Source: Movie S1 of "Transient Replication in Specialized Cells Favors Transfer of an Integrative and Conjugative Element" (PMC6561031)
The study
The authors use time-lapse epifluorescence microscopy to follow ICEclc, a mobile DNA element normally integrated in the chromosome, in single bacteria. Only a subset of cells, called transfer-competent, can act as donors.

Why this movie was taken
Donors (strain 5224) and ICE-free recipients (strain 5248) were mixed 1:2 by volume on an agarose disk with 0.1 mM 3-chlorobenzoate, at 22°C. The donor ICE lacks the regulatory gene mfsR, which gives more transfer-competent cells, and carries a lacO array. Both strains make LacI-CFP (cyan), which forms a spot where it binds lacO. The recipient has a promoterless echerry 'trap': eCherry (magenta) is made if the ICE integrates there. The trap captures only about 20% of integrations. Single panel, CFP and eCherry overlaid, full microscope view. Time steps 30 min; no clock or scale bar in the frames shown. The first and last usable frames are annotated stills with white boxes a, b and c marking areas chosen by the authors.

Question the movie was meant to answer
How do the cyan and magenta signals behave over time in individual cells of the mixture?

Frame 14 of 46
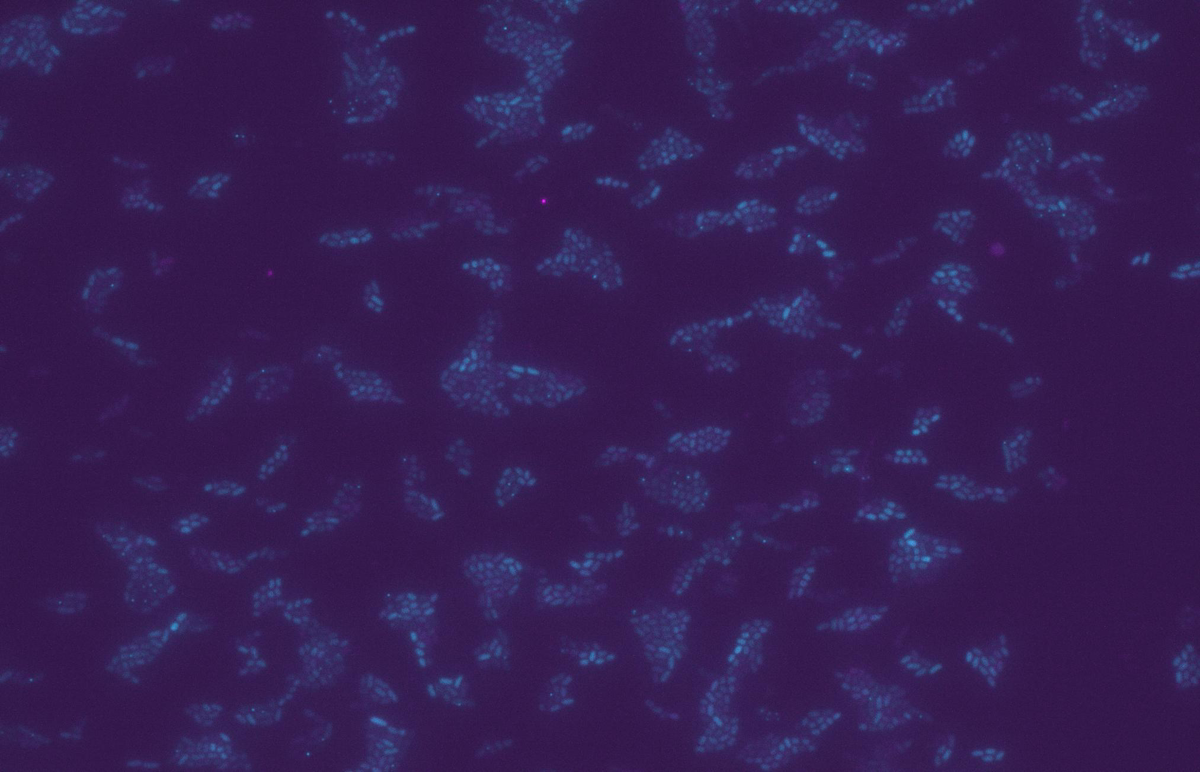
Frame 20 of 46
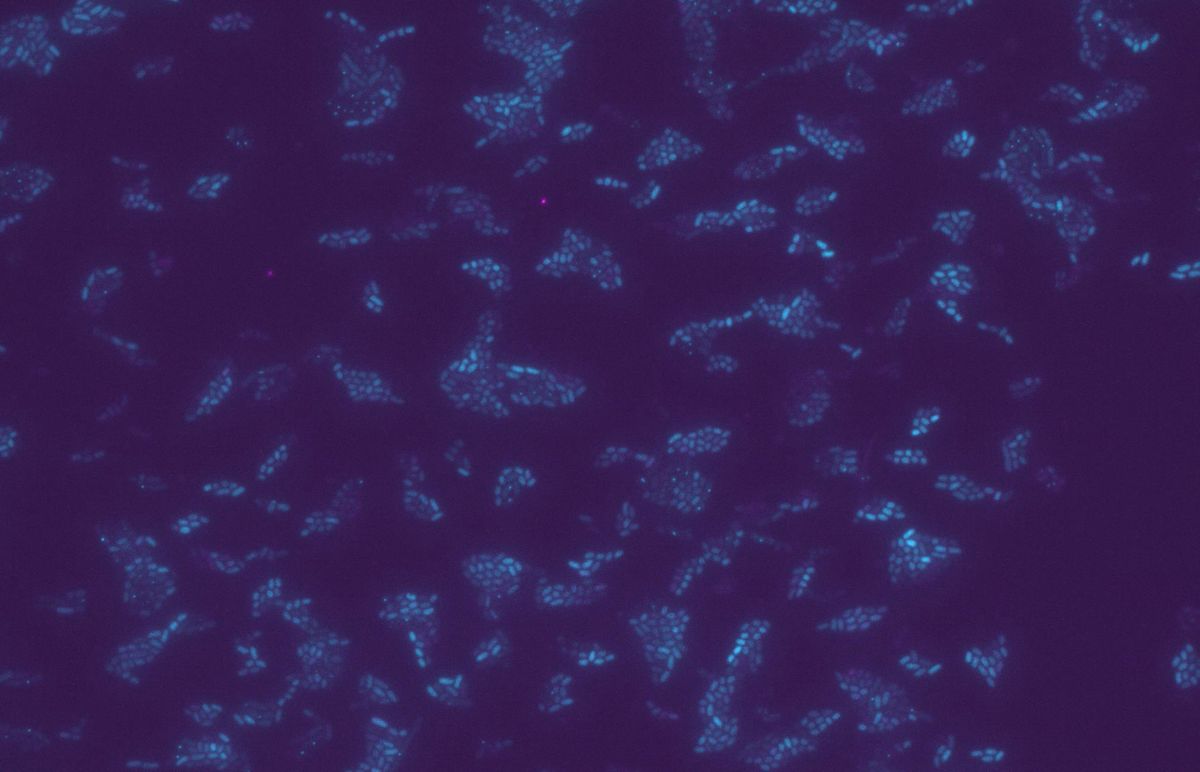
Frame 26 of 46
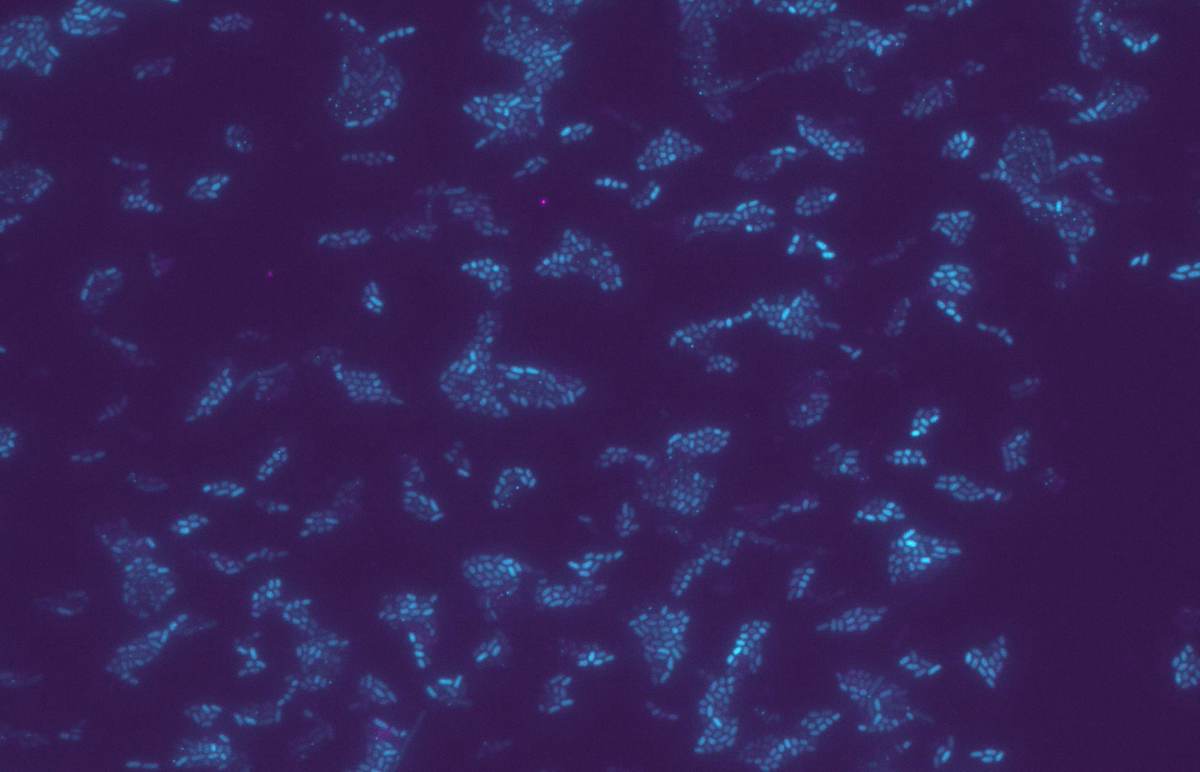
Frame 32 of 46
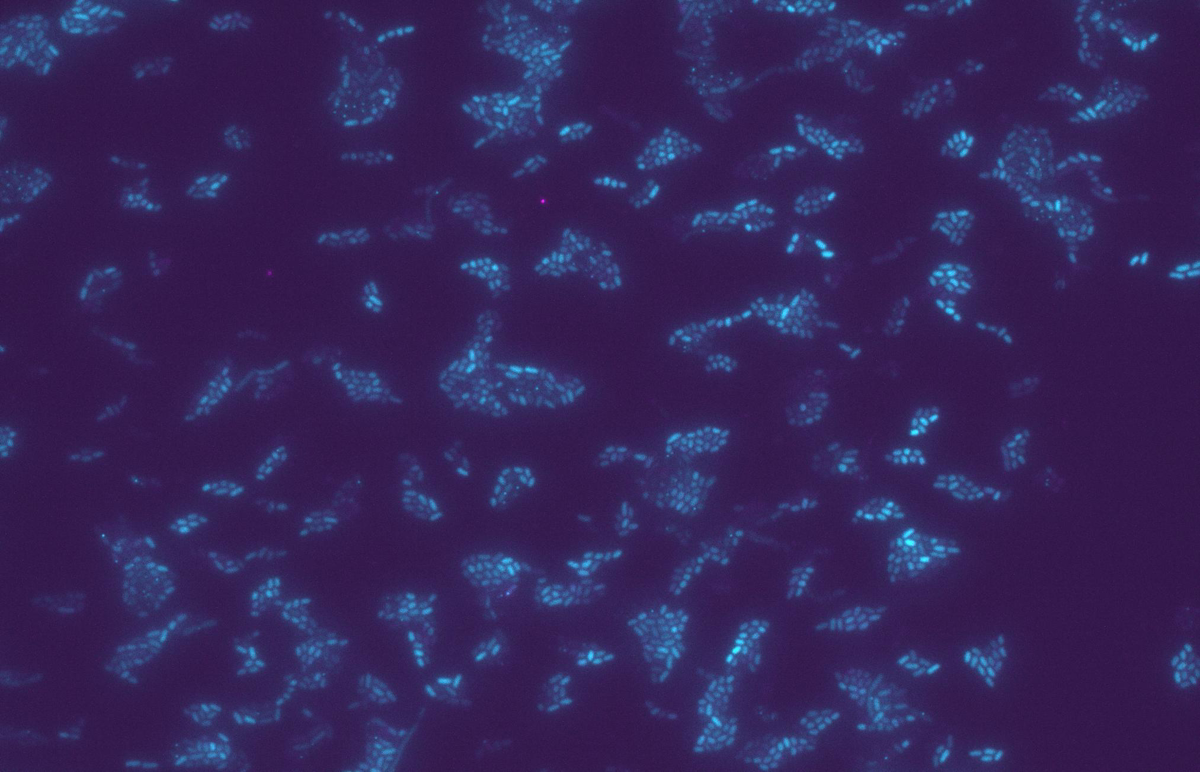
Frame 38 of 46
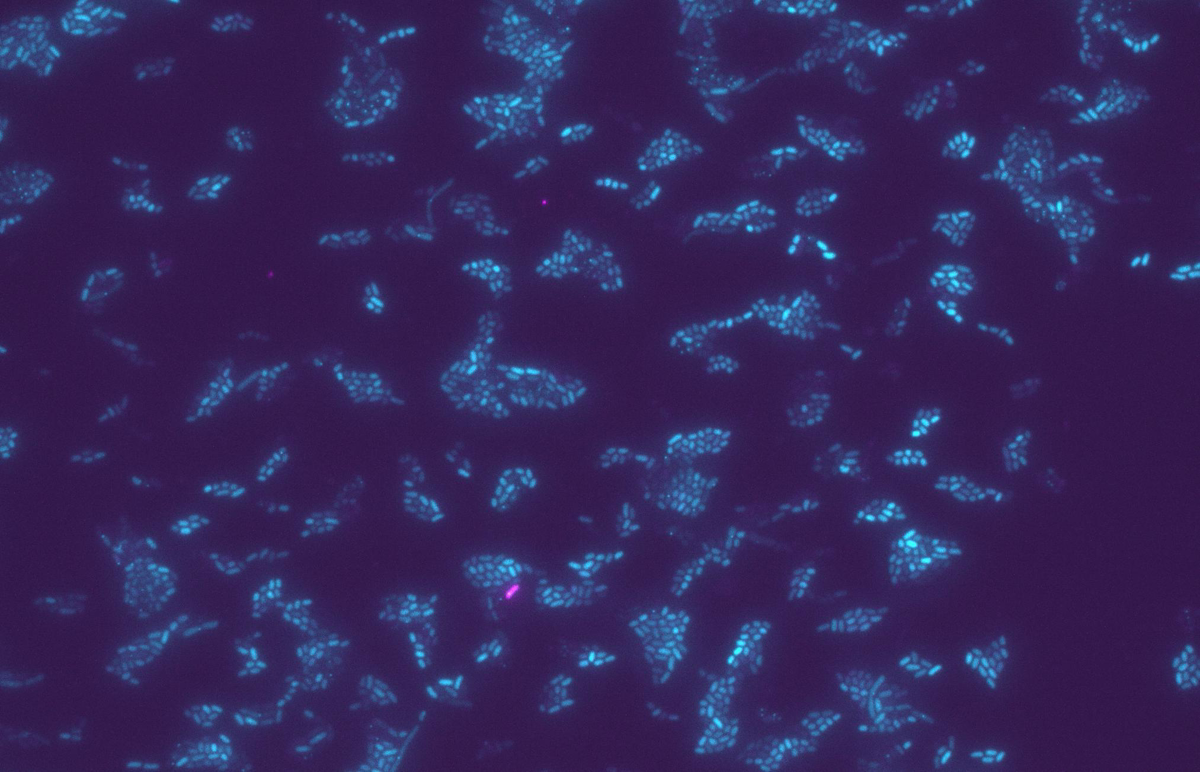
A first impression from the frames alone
One donor-recipient pair shows an ordered sequence: donor focus brightens, recipient gains a polar focus, recipient then fills with eCherry. Seen: the neighbour's LacI-CFP focus is faint near frame 14 and bright by frame 20; the rod gains its own polar focus near frame 22; faint eCherry appears along the rod near frame 32 and rises steadily to frame 45. Established: LacI-CFP needs double-stranded lacO DNA, and the trap needs integration. Inference: ICE DNA entered about 10 h in, and about 5 h separate entry from visible reporter, much longer than fluorophore maturation usually takes. The DNA may stay unintegrated for hours, or the nearly arrested cell may express the trap slowly. This is one clear case.

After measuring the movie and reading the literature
Mobile DNA enters hours before reporter turns on
In one bacterium a glowing spot taken to mark newly arrived mobile DNA appears four to five hours before the cell turns on the reporter for its insertion into the chromosome, which fits the 3.5 to 10 hour gap the authors themselves report.

What cannot be tested comes first. This movie is a two-colour overlay without phase contrast, an integrase mutant or an induced-reporter control, so it cannot say why the reporter comes late. The timing below rests on 1 of 3 cells that turn lastingly magenta; in the other 2, bright bodies hid any new focus.

In that one cell the reported order is real. A neighbour's cyan spot rises from about 10 times noise in frame 14 to about 30 in frames 19-24. The rod shows diffuse cyan until frame 21, gains a polar spot in frame 22 and reaches about 59 times noise in frame 23. Neither whole-field sharpness nor the rod's mean cyan jumps then. Magenta is flat, doubtful in frames 30-31, and clear in frame 32 at 24 SD. The gap is 4-5 h.

Could the spot be a donor's pole? After drift correction it lies inside the rod's later magenta outline in 11 of 11 earlier frames, and inside the same-frame outline in 13 of 13 later ones. The neighbour's spot is never inside the same-frame outline. Two later frames fall 1 px outside the fixed outline, within blur. A cell lying exactly above the rod is not excluded.

The donor label is weaker. The neighbour's spot becomes distinct only at frame 14-15, beside a dim cell that has two foci from the start. That cell may be the donor and the neighbour a second recipient. This would not alter the lag.

Reading the spot as double-stranded ICE DNA and magenta as integration is inference from the design, helped by the specificity control in Fig. S1. The gap may hold delayed integration, slow expression at 22 C, or both; I prefer both, without a test.

The paper already reports the result. It states 3.5 to 10 h between recipient focus and detectable eCherry, shows the same order in Fig. 5b, gives every step in Fig. S5b (focus 14 h, faint eCherry about 19 h) and names region b as a transconjugant. Our 4-5 h falls inside that range. Delayed integration is also documented for ICEBs1: about 5% of transconjugants at 2 h and 70% at 3 h.

What is left as new is a time trace for one already highlighted cell. The first reader's question, integration delay or slow reporter, is fair but not advanced by these pixels. I score it low.

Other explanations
1) The focus belongs to an overlapping donor pole. For: polar position, no phase or z-stack. Against: both spots are resolved, and the rod's spot stays inside the rod outline while the neighbour's stays outside. About 0.07; a cell lying exactly above is not excluded. 2) Gap is purely slow reporter expression or maturation. For: barely growing cell at 22 C, eCherry itself takes about 10 frames from onset to plateau. Against: nothing measured. About 0.25 given entry. 3) Gap is mainly unintegrated ICE. For: delayed integration in ICEBs1. Against: not measured here. About 0.15 given entry. 4) The neighbour is a second recipient and the adjacent two-focus cell is the donor. For: its spot becomes distinct only at frame 14-15, and Fig. 5b shows one donor feeding two recipients. Against: a donor focus could also emerge as CFP brightens field-wide. About 0.35; it changes who gave the DNA, not the lag. 5) Drift, focus or display artefact. Local drift between frames 22 and 45 is at most 2.5 px relative to frame 34 and sharpness does not jump. Under 0.02.

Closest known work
Nearest: PMC6561031 (source, opened in part): same strains, order and lag range; what is left as new is only a worked time trace for the area-b cell, with no new conclusion. PMC9956884 (opened in part): ICEBs1 in B. subtilis had integrated in about 5% of transconjugants at 2 h and about 70% at 3 h of mating; same idea of delayed integration, but by qPCR, another element and host. PMC10123120 (opened in part): labelled ICEBs1 followed toward attB in transconjugants; direct tracking, no trap reporter. PMC9849209 (abstract only): F plasmid entry and conversion to double strand timed live; no integration. PMC9286271 (opened in part): ICEclc competence in donors; no recipient timing in the passages read.

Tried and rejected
Neighbour's pole overlapping: not supported, tested with a wider search window and an unswollen outline, because the first version in a check searched only near the rod and used outlines that swell with saturation. Focus jump at frame 22: not seen. Repeat of the lag in the 2 other lasting eCherry cells: failed, 0 of 2 could be timed, so this is neither support nor contradiction. Short-lived magenta signals (for example frame 21 only, and frames 4-12) were not counted as transfers; I saw no new focus before the two examined, and the legend attributes some short-lived ones to lysis. An inward shift of the focus after eCherry onset (0.16 to 0.2-0.38 of rod length) is not claimed, since the outline swells.

